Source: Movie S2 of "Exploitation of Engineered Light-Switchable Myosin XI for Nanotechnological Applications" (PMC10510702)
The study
The authors test whether an engineered light-switchable myosin XI motor (MyLOVChar4, fused to YFP), made to drive actin faster under blue light, can be used in nanofabricated devices. This is a cell-free gliding assay: surface-bound motors propel purified rabbit muscle actin filaments, with ATP in solution.

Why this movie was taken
It tests one material combination, a biocomputation network chip with gold channel floors and surrounding SiO2 coated with PEG-silane, intended to prevent protein binding outside the tracks. Motors are attached through anti-GFP antibodies. Actin filaments carry Alexa-488 phalloidin (bright in this greyscale fluorescence image). The blue light used to see them also keeps the motors in the ON state throughout. Printed labels mark the "Loading Zone" (upper right) and the "Network" of nanochannels. Single panel, scale bar 20 µm. Recordings in the study were made at 4-10 frames per second; the exact rate here is not stated, and the movie plays at twice real speed.

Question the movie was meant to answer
Where on the chip are actin filaments found, and do they move in the loading zone, the nanochannels and the surrounding areas?

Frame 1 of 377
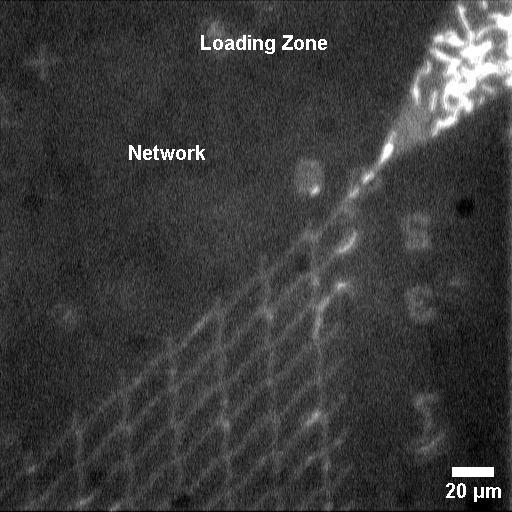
The system is a purified motor surface: antibodies hold light-switchable myosin XI on gold, and each motor binds actin, swings its lever arm and releases on ATP. Myosin XI steps toward the barbed end, so an anchored layer should push filaments pointed end first. A filament stays on track only while motors ahead catch its leading tip; PEG-silane should leave the surrounding SiO2 without motors. With the imaging light keeping motors ON, the test is whether gold binds and propels actin while the PEG-silane area stays empty.

At the start, actin is heavily concentrated in the loading zone, where bright, curved filaments overlap so densely that many cannot be told apart. The funnel leading out is nearly clear of filaments, but bright actin sits at its narrow tip and in the entry channel, and a few filaments lie in the network. The surrounding PEG-silane surface is largely bare, consistent with selective binding. Faint signal along the channels and the chip's numerals probably comes from motor YFP, unresolved actin or the gold itself. Filament position shows attachment or confinement, not transport; filaments in the channels could have glided in or landed from solution, so later frames must show whether they move.

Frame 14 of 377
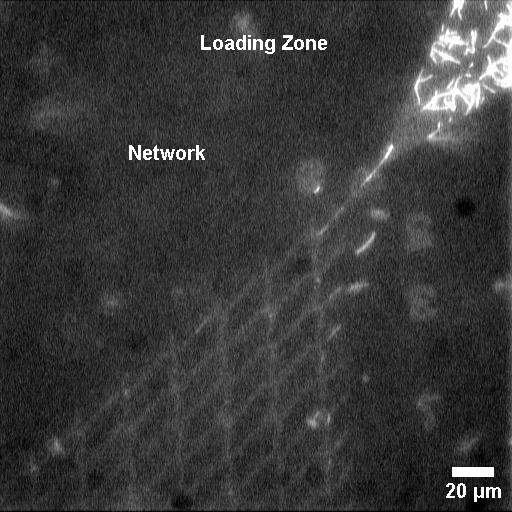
Filaments on the gold of the loading zone are now clearly gliding, so the motors there are active. The tangle rearranges within a few frames, opening bare patches, and filaments bend as motors push them along curved paths. One filament advances into the funnel along its edge and then stalls; part of it blurs and swings out over the PEG-silane, as expected if its leading tip has run past the last motors and fluctuates in solution.

In the entry channel, actin stretches from the funnel mouth toward the network, and a fainter segment appears farther down. This suggests guided transport, although the bright end at the mouth barely shifts, so some actin may be held there. Sharper focus also accounts for part of the thinning.

Beside the network, short filaments pivot back and forth, and blurred ones come and go over the PEG-silane. These are probably floating or weakly tethered, so some filaments I placed in the network earlier were not bound to channels.

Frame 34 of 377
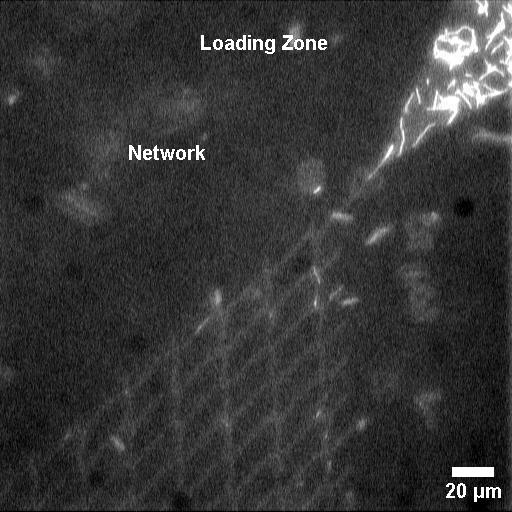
Myosin in the nanochannels is now visibly propelling actin. Two thin filaments follow one another from the entry channel into the side branch at the first junction, and each advances roughly 30 µm within the track at a steady pace, supporting the guided transport I only suspected earlier. The bright actin at the funnel mouth stays put, so something there, perhaps inactive motors or a snag, holds it while neighbouring actin moves on.

Guidance is leaky. The filament I described as stalling at the funnel edge has slid fully onto the PEG-silane and drifts away; with no motors to hold it there, it is probably back in solution. Another segment travels down the entry channel, then swings sideways off the track and blurs, as if its tip missed the next motors. Severing from the held strand could have produced it.

More filaments glide from the loading zone along both funnel walls toward the mouth. Behind them, crowded filaments curl into a bright looped tangle, probably through collisions and bundling on the open gold.

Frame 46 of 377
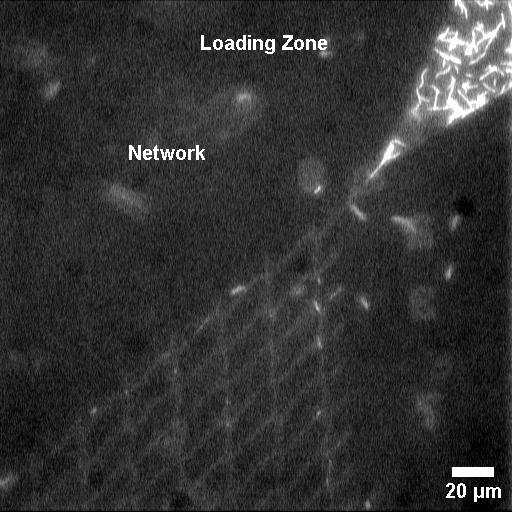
Motors on the funnel floor keep driving filaments into an exit that is not clearing. Two filaments converge on the held actin and, as its tip stays put, they fold into a compact loop, probably buckling because motors behind still push while the front is stalled. The looped tangle in the loading zone meanwhile breaks up into separate short filaments, so it was a transient collision rather than lasting bundling.

Past the jam, myosin still works: actin in the first branch moves on roughly 15–20 µm, staying in its channel.

The segment that swung off the entry channel keeps one end near the track, and that end shifts back toward the funnel. Motors could pull it that way, since direction depends on filament polarity, but blurred filaments over the PEG-silane mostly drift to the same side, so flow is as likely. That shared drift argues that these filaments are largely free in solution, not propelled.

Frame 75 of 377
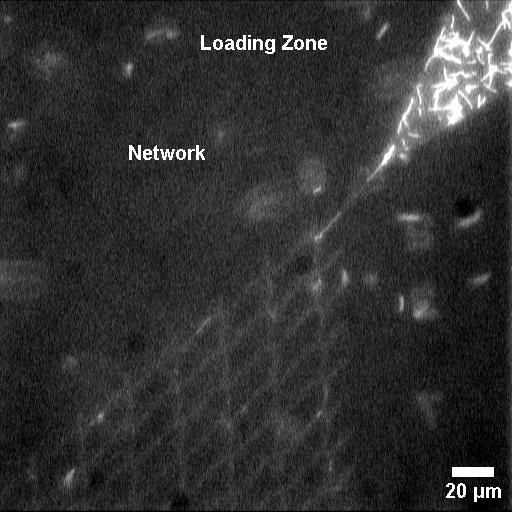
Myosin in the entry channel has now pulled actin out of the jam, so my remark that the exit was not clearing was too strong. The folded loop closes into a compact bundle, and then a thin strand lengthens from its front, separates from it and glides to the first junction, its leading end advancing roughly 25 µm within the track during the second half of the interval. The likely explanation is that its tip reached enough active motors to overcome the hold. Bright actin remains at the mouth, so release is partial; whether the strand slid free or was severed cannot be resolved.

Deeper in, the two earlier filaments keep gliding. The first forks at a junction: most of it enters a diagonal branch while a short piece continues straight, so motors on both tracks probably caught it and it broke. The second stays in the side channel.

Upstream, loading-zone motors send more filaments along both funnel walls; these queue behind the blockage. The segment that had swung off the entry channel drifts away over the PEG-silane alongside other blurred filaments, which favours flow over motor pulling.

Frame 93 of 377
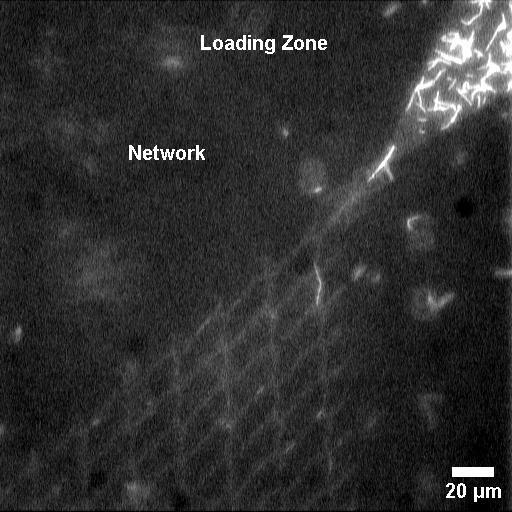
Motors in the first side channel now carry the released strand around a sharp bend and down the branch. Its leading end advances roughly 30 µm at a steady pace while its tail clears the junction, so the bend does not slow it. Because the whole filament translates within the track, this is strong evidence for motor transport rather than landing or drift.

Transport is not always outward. The filament that had entered a diagonal branch stops where that branch meets another channel, beside a parked filament, and a filament then glides back up the same branch at similar speed. It has probably made a U-turn, which symmetric motor coverage allows.

The jam persists, but actin still slips past it. A filament arriving at its rear hooks, appears to slide alongside the bundle, and ends with one end jutting sideways over the PEG-silane, probably because its leading tip outran the motors. Most of the funnel behind is now empty, and a short piece drifts off the lower edge.

Beside the network, two filaments stay caught on the chip's numerals, bending while neighbours drift past. The numerals may be motor-bearing gold too, so not all actin outside the network is free in solution.

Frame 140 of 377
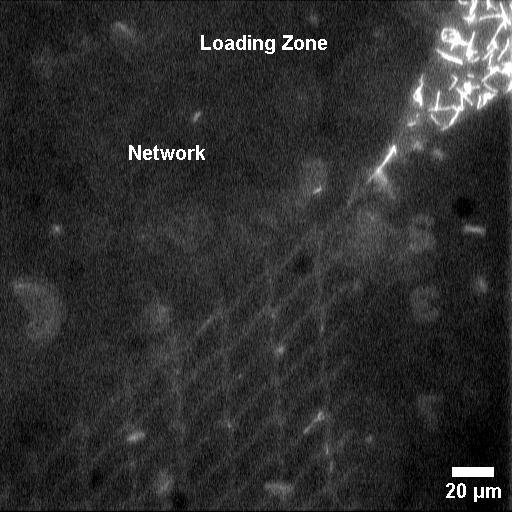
Myosin in the nanochannels now sustains long-range transport. The released strand glides about 60 µm down the side channel, advancing at every step. At a lower junction, where a short filament is parked, its front forks: a small piece breaks away straight on down the channel while the main part folds up and pulls itself into a diagonal branch. Motors on both tracks probably held it at once, and the tension or the parked filament broke it.

The filament returning up its diagonal reaches the side channel as the strand passes, moves on toward the funnel and turns into another branch, so opposing traffic shares these tracks. A thin filament also follows the strand out of the entry channel.

The entry channel is less reliable for others. Another segment separates ahead of the jam and glides toward the first junction, but it slows, swings at the track edge and detaches. The front of the held bundle swings as a blurred fan over the PEG-silane while its upstream end stays fixed. This places the main hold near the rear, rather than at a stalled front tip.

The two filaments caught on the numerals have left, so that attachment was weak. In the loading zone, gliding continues and some actin curls into a ring.

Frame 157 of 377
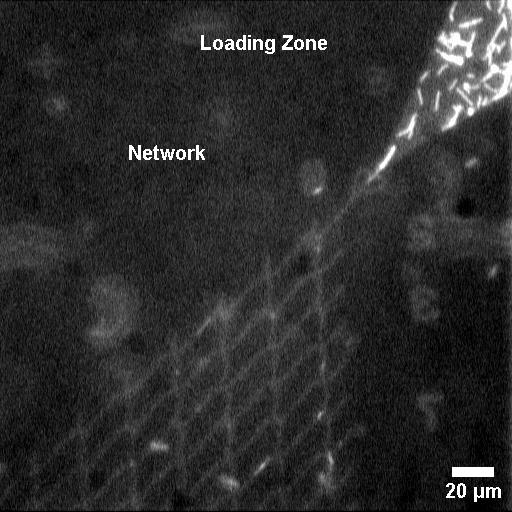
Myosin in the nanochannels keeps transporting the released strand, which advances steadily another 30 µm or so along its diagonal branch. Most motors along this route must therefore remain active. The piece that broke from its front glides on down the side channel but stops within a few frames beside a dim stationary filament, where it stays, so inactive motors or a snag probably hold actin there. Two thin filaments follow down the entry and side channels at a similar pace, so the jam is still passing actin.

At the funnel exit, the blurred fan separates from the held bundle and drifts over the PEG-silane with other out-of-focus filaments, so that actin is lost to solution. The bundle itself does not move, with its rear end in the same place, so the swinging actin was not what held it.

Loading-zone motors meanwhile resupply the jam. A short filament glides down the funnel wall, lies against the bundle's rear and then merges with it visually. Behind it, a linked group breaks apart and its members follow the same wall, ending in a forked cluster queued just upstream. The wall gathers filaments effectively, but the narrow exit limits how many enter the network.

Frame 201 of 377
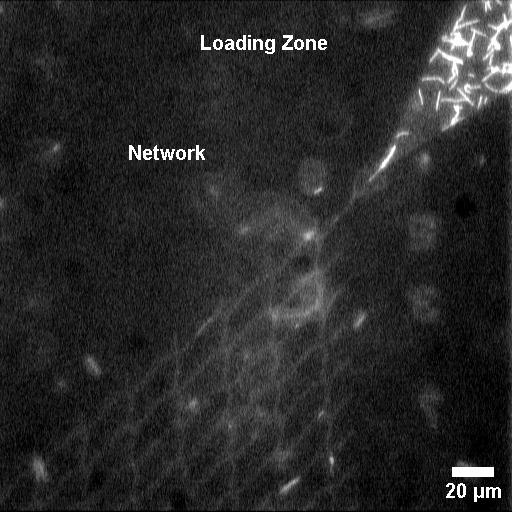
The jam is now held in balance: loading-zone motors keep feeding it, while actin escapes sideways, upstream and occasionally down the track. The forked cluster reaches the bundle's rear, but one member bends round and glides back along the lower wall, probably because its leading end turned on gold with no preferred direction. The bundle briefly thickens, then thins as a blurred piece separates onto the PEG-silane, probably pushed past the last motors. Shortly after, a short segment leaves the front and glides to the first junction. Another filament is already approaching the rear.

In the network, the released strand reaches the edge of view along its diagonal by about frame 174. One thin filament continues down the side channel. Another turns into a diagonal branch and stops after roughly 10–15 µm, while a separate filament drifting across the track there briefly lies over it. Filaments lower in the side channel and on an outer diagonal stay put, so some bound actin is not being propelled.

Large, diffuse actin clumps cross the chip at a steady pace, ignoring the channels. All move the same way, about 100 µm, which strengthens the case for flow above the surface.

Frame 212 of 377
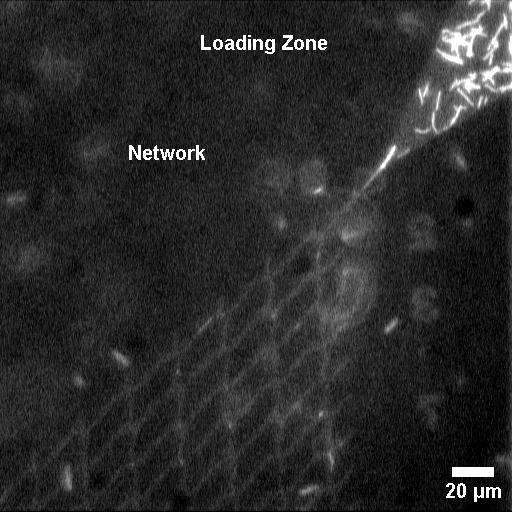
Motors at the funnel exit take in one more filament, and the jam again extends actin forward as well as shedding it at the rear. The approaching filament straightens as it slides against the bundle's rear and merges with it. A short hooked piece then juts out at the rear and ends as a fainter segment beside it, probably partly detached. Late in the interval the bundle's front lengthens as a thin strand into the entry channel, suggesting that motors ahead have caught a leading tip, though it has not separated.

Farther along, the short segment that left the jam moves through the first junction and into the first side channel, covering roughly 15 µm. Its path turns with the track while the blurred clumps nearby drift across the channels, so motor transport is more likely than flow. Filaments lower in that channel and on an outer diagonal remain in place.

Loading-zone filaments keep gliding: bare gold opens between groups, and several curve along the lower wall toward the exit, forming the next queue.

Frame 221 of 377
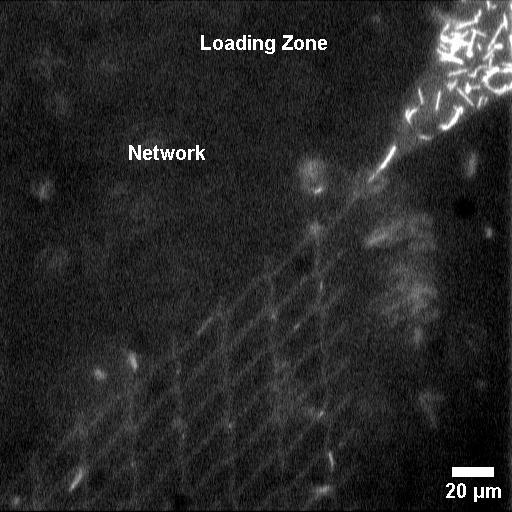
Motors at the funnel exit fail to turn the bundle's forward extension into transport. The thin strand in the entry channel separates from the bundle, shortens into a bright blurred patch and shifts sideways, so its tip probably missed the motors ahead. The patch settles on one of two small loops flanking the bundle's front. These loops are fixed parts of the chip, probably a rectifier, an element used in such networks (PMC9920894) to turn back wrong-way filaments. The bundle ends shorter and thinner, its rear still fixed, so my suggestion that a tip had been caught did not hold up.

The faint segment I called partly detached at the bundle's rear instead glides back upstream along the lower wall, roughly 10–15 µm. It may have hooked its leading end around, since polarity sets direction and motor-coated gold has no preferred one. Another filament leaves that wall and crosses the funnel, so the expected queue thins.

Transport continues past the jam: the short segment moves steadily about 15 µm down the first side channel, while blurred clumps drift across the tracks. Filaments farther down that channel and on the outer diagonal stay put.

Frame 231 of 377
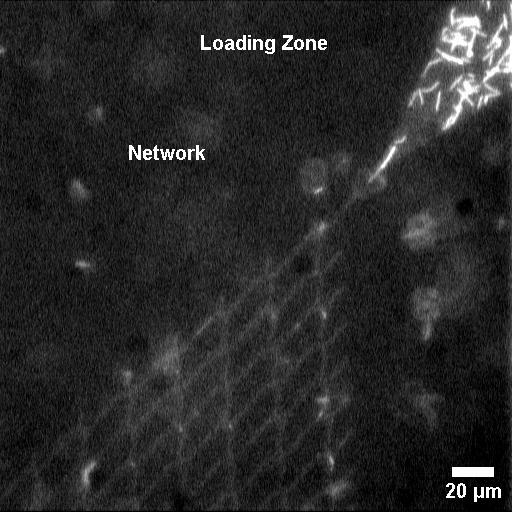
Motors on the funnel's upper wall now resupply the jam. A filament there aligns with the wall and stretches along it, then a short piece separates and glides to the bundle's rear, where it bends, probably because its front is blocked while motors behind keep pushing. The bundle holds its place and passes nothing forward. The shed actin patch still brightens one of the chip's loops beside the bundle and creeps around it, more slowly than filaments glide in the channels, so it is at least loosely held there.

On the lower wall, the piece gliding upstream meets the curved filament there and can no longer be told apart from it. Actin then gathers into a branched cluster, consistent with opposite-polarity traffic colliding.

Past the jam, the short segment keeps gliding roughly 14 µm down the first side channel, so motors there remain active. An elongated filament near the network's far lower edge shifts slowly sideways and bends in the direction of the drifting blurs; if it is the one I called stationary on the outer diagonal, it is only loosely held.

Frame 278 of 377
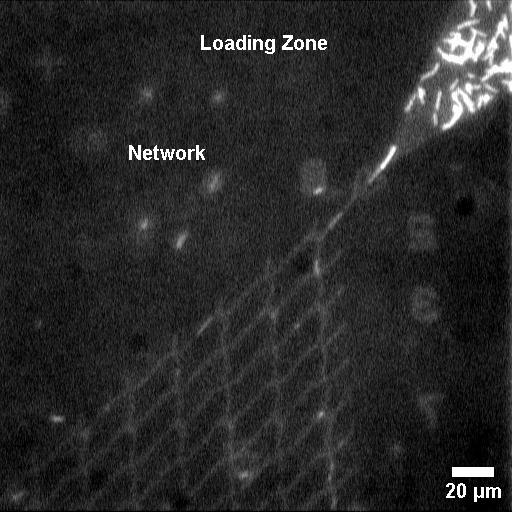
Motors in the entry channel now turn leakage into delivery. The upper-wall piece merges with the jam, which thickens briefly. Another filament glides down that wall into its rear, and a short segment then appears just ahead of the bundle and glides to the first junction, turning into the side channel. It covers roughly 50 µm at an even pace, with a second segment following down the entry channel. Both keep to the track, which supports motor transport. The bundle's rear stays fixed, so it probably sheds pieces from its front as new actin arrives, although severing cannot be told from slipping free. The actin patch on the chip's loop has faded.

Deeper in, the filament long parked low in the side channel starts to glide away just as the earlier short segment approaches from behind. The hold there was reversible, and the motors below it are active; contact between the two is not visible.

Upstream, actin stretches along the lower wall toward the exit, then withdraws, probably because opposing filament polarities compete.

The elongated filament near the network's far edge appears to drift across the channels and blur, so it was not firmly bound. The filament on the nearest numeral stays put, and as the clumps clear, the numerals show faint signal, consistent with protein-coated gold.

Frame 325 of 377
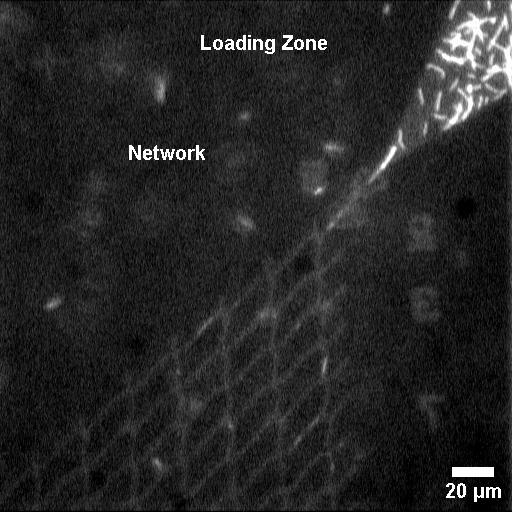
Myosin in the side channel now moves two filaments in convoy. The second segment follows the first through the junction, and both glide roughly 75 µm along the same route, keeping about 25 µm apart. That points to a fairly uniform active motor layer there. As the leader nears the lower junction, the short filament long parked at the mouth of the diagonal branch starts to glide, and the leader turns in behind it, so the two travel down the branch in tandem. Parking was therefore reversible; whether the leader's arrival or chance rebinding by motors freed it cannot be told. The trailing segment is still in the side channel.

At the exit, gold captures filaments without committing their direction. Several reach the jam's rear, but at least one seems to bend away and return upstream along the lower wall, leaving the funnel briefly empty before a new forked group arrives. The bundle stays fixed, yet another segment appears ahead of it and advances in the entry channel, though a passing clump partly obscures it.

The outer-diagonal filament remains in place, so it was not the one I saw drift away.

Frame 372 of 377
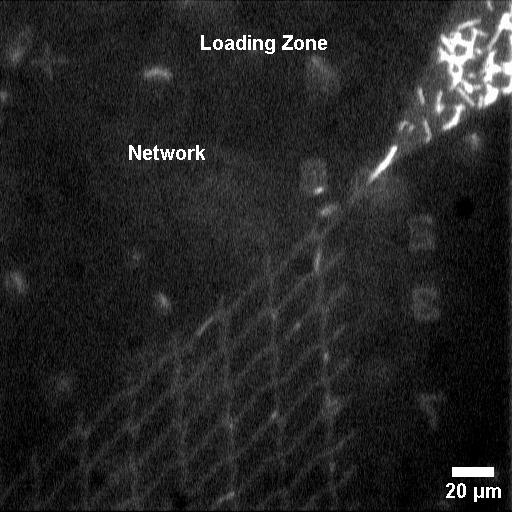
Myosin in the entry channel and first junction is now working as a repeat delivery line. The segment ahead of the jam reaches the junction, pauses there for about eight frames, then glides about 60 µm down the side channel at an even pace. Later a thin strand extends from the bundle's front, separates, kinks at the junction and enters the same channel. The jam therefore sheds actin forward again while its rear stays fixed. Deeper in, the trailing filament of the convoy turns into the diagonal branch and glides toward the edge of view.

Actin also enters without using the funnel. A drifting filament comes to rest at a crossing on the next channel over, fluctuates for about fifteen frames and then glides off down that track, so channel motors can capture filaments from solution.

Loading-zone motors replace what leaves: filaments reach the bundle's rear, bend or fork beside it, and merge. On the lower wall one tip bends over the PEG-silane, and a blurred piece then appears just outside, probably lost from the gold.

The outer-diagonal and numeral filaments remain parked, so binding does not guarantee propulsion. Blurred actin over the PEG-silane keeps drifting across tracks, supporting flow rather than motor transport there.

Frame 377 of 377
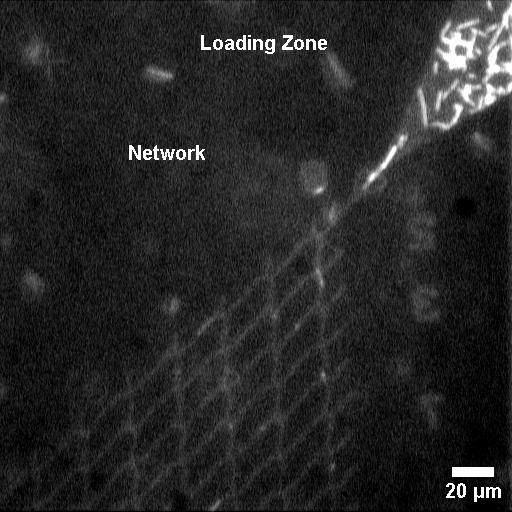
Myosin in the nanochannels is still driving actin as the movie ends. The newest strand and the segment ahead of it both move roughly 8 µm down the first side channel at similar pace, while a filament near the network's lower edge continues along its diagonal branch. At the exit, a small forked pair slides down to the bundle's rear, straightens and joins it. The bundle's front lengthens slightly between the chip's two small loops, so this tip may either find motors ahead or swing off. Upstream, a hooked filament bends across the funnel toward two others that have closed end to end, forming the next queue.

Beside the entry channel, a blurred filament mainly pivots, as expected for actin tethered at one point. The numeral and outer-diagonal filaments stay parked.

Together, the movie shows motor-driven gliding in the loading zone and along some channels, with a jam-limited exit. Actin over the PEG-silane mostly drifts, consistent with selective but imperfect confinement to gold.

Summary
Surface-bound myosin XI pushes actin along gold using ATP. A filament stays on track only while its leading tip finds motors; PEG-silane should deny it motors elsewhere. The frame rate is not given, so times are frame numbers (377 frames, about 38–94 s at 4–10 per second). At frame 1, actin crowds the loading zone. By frame 14 it glides there, and by frame 34 two filaments enter a side channel. A bundle jams the funnel exit, with its rear fixed throughout. Loading-zone motors keep feeding it, while it releases actin forward or loses it sideways. One long strand separates near frame 68, breaks at a lower junction near frame 134 and reaches the edge of view by about frame 174. A forward extension fails around frame 221, but two filaments then travel in convoy (frames 278–325) and more follow to frame 377. Channel filaments advance about 1.5–1.7 µm per frame early, midway and late (roughly 6–17 µm/s if recorded at 4–10 per second), so the motors show no obvious loss of activity. Blurred actin over PEG-silane mostly drifts with flow.

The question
The movie answers this partly. Actin is densest in the loading zone, where it clearly glides (frames 14–377). Fewer filaments occupy the nanochannels. Many of these glide, turning with the tracks, while others stay parked, so binding does not ensure propulsion; two parked filaments later glide off (near frames 265 and 314), so parking can be reversible. Most moving filaments enter through the funnel, but at least one is captured from solution and then propelled (frames 327–372), so being in a channel does not prove delivery by the loading zone. In surrounding areas, blurred filaments drift in a shared direction across the channels (clearest near frame 201), which suggests flow rather than motors. A few filaments pivot or sit on the numerals, which are probably gold. PEG-silane therefore appears to limit stable binding, but filaments do leave the tracks. Without an uncoated comparison or a motor-density measurement, the movie cannot show how well it blocks protein.

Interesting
First, the jam's rear stays fixed while neighbouring actin moves. Its front lies between two small fixed loops, probably a rectifier built into the chip. Inactive, rigor-like motors, a channel defect or the exit geometry could hold it; I am confident of the hold but not its cause. Removing inactive motors by actin affinity (PMC6494787), and imaging the same exit before and after motor renewal, would help separate these.

Second, all ten filaments followed through the first junction turn into the side channel and none continues straight, whereas at a lower junction some turn and some go straight. In networks of this type, split junctions are meant to divide filaments evenly (PMC9920894), so if this is one, the bias would distort a computation. Other filaments glide along the far part of the straight-on diagonal, so motors are not missing from that whole track; junction geometry or a local gap could explain it. My confidence in the bias here is moderate and in its cause low. Counting turns on many chips and mapping motor YFP would test it.

Third, some filaments go the wrong way. Several near the jam return upstream (frames 174, 221, 304), and one in a channel probably makes a U-turn near frame 81 and comes back to meet outgoing actin. Their leading ends probably turn around on gold lacking a preferred direction. My confidence is moderate, because crowding obscures identities. Sparse, end-labelled filaments in funnels and channels of different widths would reveal turning and polarity.

